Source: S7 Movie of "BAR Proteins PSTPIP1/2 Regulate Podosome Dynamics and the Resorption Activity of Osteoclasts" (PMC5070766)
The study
The authors use osteoclasts, multinucleated bone-digesting cells, derived from the mouse line Raw264.7 with RANKL. They deplete chosen proteins with siRNA and examine podosomes and sealing zones, the F-actin-rich structures with which osteoclasts enclose the area of surface being digested.

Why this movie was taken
It shows the depleted condition for PTPN6, a protein tyrosine phosphatase; S6 Movie is the matching control. Osteoclasts were treated with siRNA against PTPN6, plated on osteological discs (hydroxyapatite-coated, bone-mimicking), and infected 24 h later with an adenovirus encoding the mRFP-tagged actin-binding domain of ezrin, which labels F-actin and so the sealing zones. Imaging began after 32 h. Single greyscale fluorescence channel, one panel; brighter means more label. One frame per minute, 30 frames, about 30 min. No clock or scale bar is visible in the first and last frames.

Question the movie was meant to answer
How do the shape, size and position of sealing zones behave over about half an hour in osteoclasts depleted of PTPN6?

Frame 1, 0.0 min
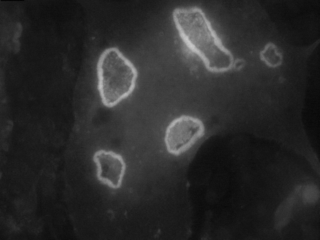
One large osteoclast appears to fill most of the field, and it has already sealed off several separate patches of the mineral-coated disc. Each closed band is a sealing zone, a dense belt of podosomes: actin cores nucleated through Arp2/3, linked by a mesh of actin filaments and anchored to the substrate through integrins, chiefly αvβ3 in osteoclasts. Inside such a belt, the cell normally pumps protons and secretes enzymes such as cathepsin K across a ruffled membrane, so that acid dissolves mineral in a confined space. The belt is not fixed. Podosomes turn over within minutes, and a zone moves or reshapes when assembly on one side outpaces loss on another, under tyrosine kinase and phosphatase control. Depleting PTPN6 (SHP-1) tests whether this phosphatase helps set that balance.

At this moment the F-actin reporter outlines four well-formed zones and a smaller ring, all continuous, plus a tiny ring touching the end of the elongated zone, which may be a newly forming, shrinking or budding zone. So sealing zones can exist under this treatment. Grainy signal within the larger belts probably reflects actin at the enclosed membrane, perhaps the ruffled border. Angular and indented outlines hint at uneven local remodelling, but a single frame cannot show movement.

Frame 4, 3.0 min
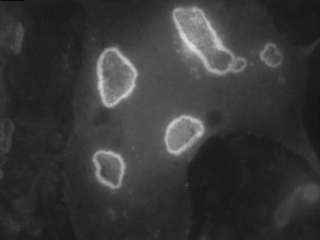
The osteoclast is extending one sealing zone locally while holding most of its other belts in place. The rounded end of the elongated zone advances slightly outward, and the small ring touching it widens steadily into a clear, closed loop, so growth now looks likelier than the shrinkage I left open. Probably podosomes assemble on the outer side of these belts faster than they are lost there, while those inside disassemble. The two belts now press along a shared boundary. In other osteoclasts touching zones can fuse, but here both walls remain. The large rounded zone and the isolated small ring barely change, so expansion is set belt by belt, not by the whole cell.

Within the zone beside the dark neighbouring area, F-actin-poor gaps fill in over the three minutes, perhaps as the enclosed membrane settles against the disc or its actin reorganises. PTPN6 depletion therefore leaves local remodelling possible, but its effect cannot be judged without the control.

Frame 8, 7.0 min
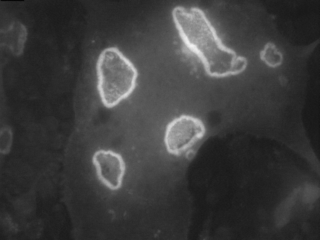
The osteoclast is now fusing two sealing zones. The small ring and the end of the elongated zone first flatten together, then their outer walls join into one continuous contour, while the shared wall stays as a thinner, dimmer partition. Fusion is thus under way but incomplete. Podosomes in that partition are probably being lost without full replacement, while those on the outer edge are maintained, which would keep this end sealed as the enclosed area enlarges.

The far end of the same zone looks less secure. Its wall becomes faint at 4 to 5 min, folds inward at 6 min, and at 7 min the belt is interrupted there, with grainy F-actin just inside the gap, probably podosomes assembling further in. Whether the seal leaks cannot be seen.

Elsewhere the notched zone smooths its indentation, a tiny new ring appears outside the zone beside the dark area, where an F-actin-poor strip again lines the inner edge, and the large rounded zone keeps its outline. In the dim neighbouring cell, two small touching rings also become one oval by 4 min, so belts are joining in more than one place.

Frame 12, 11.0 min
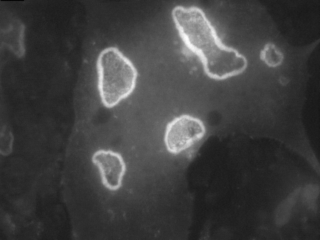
The osteoclast completes the fusion: two sealing zones now share one belt. The partition opens first at one end, is reduced to a short inward spur by 9 min, and leaves only a small kink in the wall by 11 min. Its podosomes, now facing enclosed space on both sides, probably disassemble without replacement, while the outer belt stays continuous, so the seal at this end probably holds. At the far end, the interrupted wall is closed again by 8 min as a clean, concave belt, which then moves back outward but is still slightly dipped at 11 min.

The notched zone, which I described as smoothing, repeats that sequence: at 10 min one wall breaks up into grainy F-actin, and by 11 min a continuous wall stands further in. Local loss of a belt segment followed by rebuilding inside it thus looks like a common way for these walls to move. Beside the dark area, the tiny ring brightens and tightens at 8 to 10 min, then loses its outline as bright, grainy F-actin builds along the neighbouring belt's inner edge; it may have collapsed or been absorbed, but clear fusion is not visible. The large rounded zone still holds its outline.

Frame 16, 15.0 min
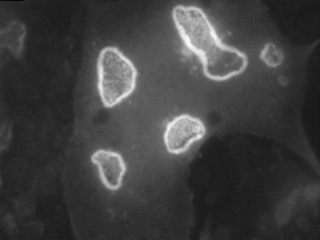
The osteoclast rebuilds one side of the sealing zone beside the dark area, moving that wall inward. Grainy F-actin along the wall spreads and blurs at 12 min, the wall buckles inward by 13 min, and by 14 min a clean, concave belt stands there with a short bright spur inside, mostly gone by 15 min. The grainy actin I noted at 11 min was thus probably new podosomes assembling inside the old wall as outer ones were lost. The opposite wall barely moves, so this side retracts and the enclosed area shrinks slightly. Whether the seal leaked meanwhile cannot be seen.

The fused zone loses its last kink, but F-actin stays sparse inside its bulging end and dense in the elongated part. That rounded end was already actin-poor before the small ring joined it, so the contrast was not created by the fusion. Elsewhere, the large rounded zone dents briefly and straightens, its inner actin looking more textured, and the notched zone keeps its infolding, with a thin actin arc attached inside that wall at 12 to 13 min.

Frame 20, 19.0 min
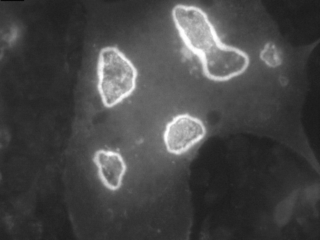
The osteoclast reverses the retraction beside the dark area: the wall that had buckled inward moves back out. F-actin gathers inside that corner at 16 min, then the concave belt flattens to a nearly straight, continuous edge by about 18 min, and the F-actin-poor strip behind it largely fills in. New podosomes probably now assemble on the outer side faster than inner ones replace them, so the earlier inward shift was one swing of a back-and-forth wall rather than steady shrinkage.

Inside the large rounded zone, evenly grained actin breaks into coarse, shifting patches from about 17 min while the belt holds its outline, so enclosed actin can reorganise independently of the seal, perhaps with ruffled-border remodelling. The notched zone pulls in its protruding lobe, making its notch shallower. The isolated small ring becomes less distinct as F-actin fills its centre. In the dim neighbouring cell, one actin loop loses its outline and condenses into a bright clump with a diffuse halo, while the oval formed earlier shrinks and fades; both zones are probably being dismantled. The fused zone stays stable, its bulging end still actin-poor.

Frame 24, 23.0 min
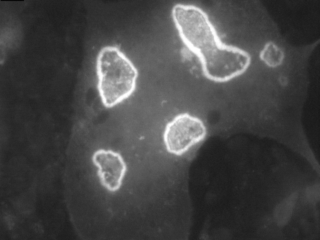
The osteoclast deepens the notch in the notched zone, reversing the smoothing at 19 min. F-actin concentrates at the protruding lobe at 20 min, and a small patch lies just outside it at 21 min, still joined by a thin strand, perhaps podosomes left behind or shed, and almost gone by 22 min. The lobe then rounds out again while the wall below it caves in, with bright, grainy actin just inside by 23 min. This resembles the earlier inward shift beside the dark area, so new podosomes probably assemble inside that stretch as outer ones are lost.

The isolated small ring regains a clear, more open contour, so the fading I noted was reversible remodelling, not loss of the zone. In the dim neighbouring cell, by contrast, the shrinking oval is gone by 22 min. In the large rounded zone, the enclosed actin keeps rearranging into coarse patches, and one wall kinks slightly inward by 23 min. The fused zone remains a single belt whose ends both edge outward, with the bulging end still actin-poor inside but holding several bright puncta. A compact actin spot appears near the cell edge at 21 min. The main zones thus reshape locally while staying in place.

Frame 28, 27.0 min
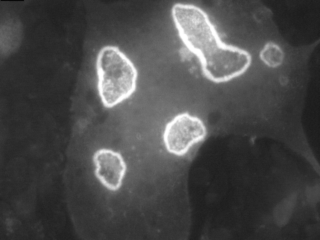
The osteoclast again reverses wall movements in two sealing zones without moving either zone. In the notched zone, the grainy F-actin just inside the caved-in wall thins out by 25 min; that wall then shifts outward as the lobe draws in slightly, leaving a shallow notch. The inner assembly I proposed at 23 min therefore did not become a lasting retraction. Beside the dark area, the nearly straight wall thickens and buckles inward at 24 to 25 min and stays concave, repeating its earlier swing. Probably podosome assembly switches between the inner and outer sides of a belt, keeping net displacement small.

The large rounded zone keeps a slight bend in the wall that kinked, while the belt thickens on the inner side there, and its enclosed actin sorts into a sparse patch and a coarser, denser region. The fused zone stays joined, with its bulging end still actin-poor. The isolated small ring rounds up. A faint loop appears from about 26 min near the cell edge beyond it, and the spot I noted near another edge spreads into a diffuse patch; either could be a nascent podosome ring.

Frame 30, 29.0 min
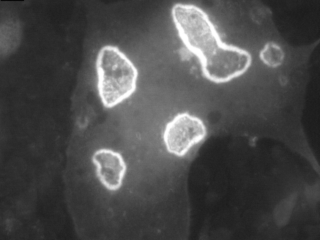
The osteoclast swings the notched zone's wall inward once more. The belt there turns irregular and grainy at 28 min, and by 29 min a clean, concave wall stands further in beneath a more pointed lobe. This grainy-then-clean order matches the rebuild seen beside the dark area at 13 to 14 min, so podosomes probably reassembled just inside the old wall. Beside the dark area, the buckled wall thickens and begins to straighten.

Within the large rounded zone, enclosed F-actin divides more sharply into a sparse half with a bright cluster and a streaked, denser half, while its belt stays put. The fused zone remains one belt with its bulging end still actin-poor. Near the cell edge, a diffuse actin patch sharpens into a small open loop, perhaps podosomes regrouping.

Over this half hour, the PTPN6-depleted cell fused two zones and reshaped others, yet the main zones hardly travelled. In the matching control (S6 Movie), rings expand, join, break and vanish, and after 10 min only about 40 to 50% of belt signal is still in place, against at least 95% here. That fits more stable zones after depletion, though one cell each cannot establish it.

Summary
Osteoclasts seal off patches of mineral with belts of podosomes, actin cores that turn over within minutes; a belt moves where assembly on one side outpaces loss on the other. At 0 min one large PTPN6-depleted cell held four well-formed zones, a smaller ring and a tiny ring touching the elongated zone. The tiny ring widened by 3 min, its outer wall joined the elongated zone's by 7 min, and the partition shrank to a kink by 11 min, leaving one belt. At that zone's far end the wall opened at 7 min, closed further in by 8 min, then moved outward past its starting line; the merged end also edged outward. Two zones swung stretches of wall in and out: beside the dark area (inward at 13 to 15 min, nearly straight by 18, inward again at 24 to 25) and in the notched zone (inward at 10 to 11 and by 23, partly back by 27, inward at 29). A grainy or interrupted wall often preceded a clean new one, probably podosomes reassembling alongside the old. The large rounded zone kept its outline while its enclosed actin reorganised.

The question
Shape was changeable but position was stable. The elongated zone's area grew by about half, through fusion and outward movement of both ends (0, 7, 15 and 29 min). The zone beside the dark area dipped in size at 12 to 14 min and ended roughly 10 to 20% larger, and the large rounded and notched zones changed by less than about 10%; their centres hardly moved. After 10 min at least 95% of belt signal was still in place. In the matching control (S6), rings spread, joined, broke and disappeared, leaving about 40 to 50% in place; three other control cells (S1, S8, S11) kept 24 to 46% after ten frames, and a PTPN12-depleted cell (S9) also kept about a third. PTPN6 depletion is therefore associated with long-lived, stationary zones that can still fuse and remodel, which suggests that the phosphatase normally promotes belt disassembly or movement. One cell per movie, no scale and no knockdown measured here mean this is support, not proof; substrate matters too, since zones are small and relatively stable on bone but unstable on coated glass in other work (PMC3230604).

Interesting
First, the fused zone kept an actin-poor end and an actin-dense part throughout, with no wall between them. The rounded end was already poorer before the fusion at 7 to 11 min, so the contrast is not a relic of the joined ring. The enclosed membrane may keep local identity, for example in ruffling or resorption. I am confident of the pattern, unsure of its meaning; co-imaging V-ATPase and a pH probe would test it.

Second, wall swings recur at the same stretches while neighbouring stretches hold, and a segment may open before it is rebuilt (7 and 10 min). Local signalling, membrane tension or substrate roughness could drive this, and brief openings might let acid escape. I am fairly sure of the recurrence, but two zones cannot establish a rhythm. Tracking contours in longer movies with integrin markers and a diffusible pH dye would help.

Third, in the dim area opposite, probably a neighbouring cell, two small rings merged by 4 min and that oval shrank away by 22 min; a second zone condensed into a clump at 17 to 20 min and gave way to a broad speckled patch by 27 min. The main cell's zones persisted meanwhile. Zone stability may vary between cells, perhaps with knockdown level, though that cell may simply be rounding up. Marking siRNA uptake and measuring zone lifetimes per cell would test this.

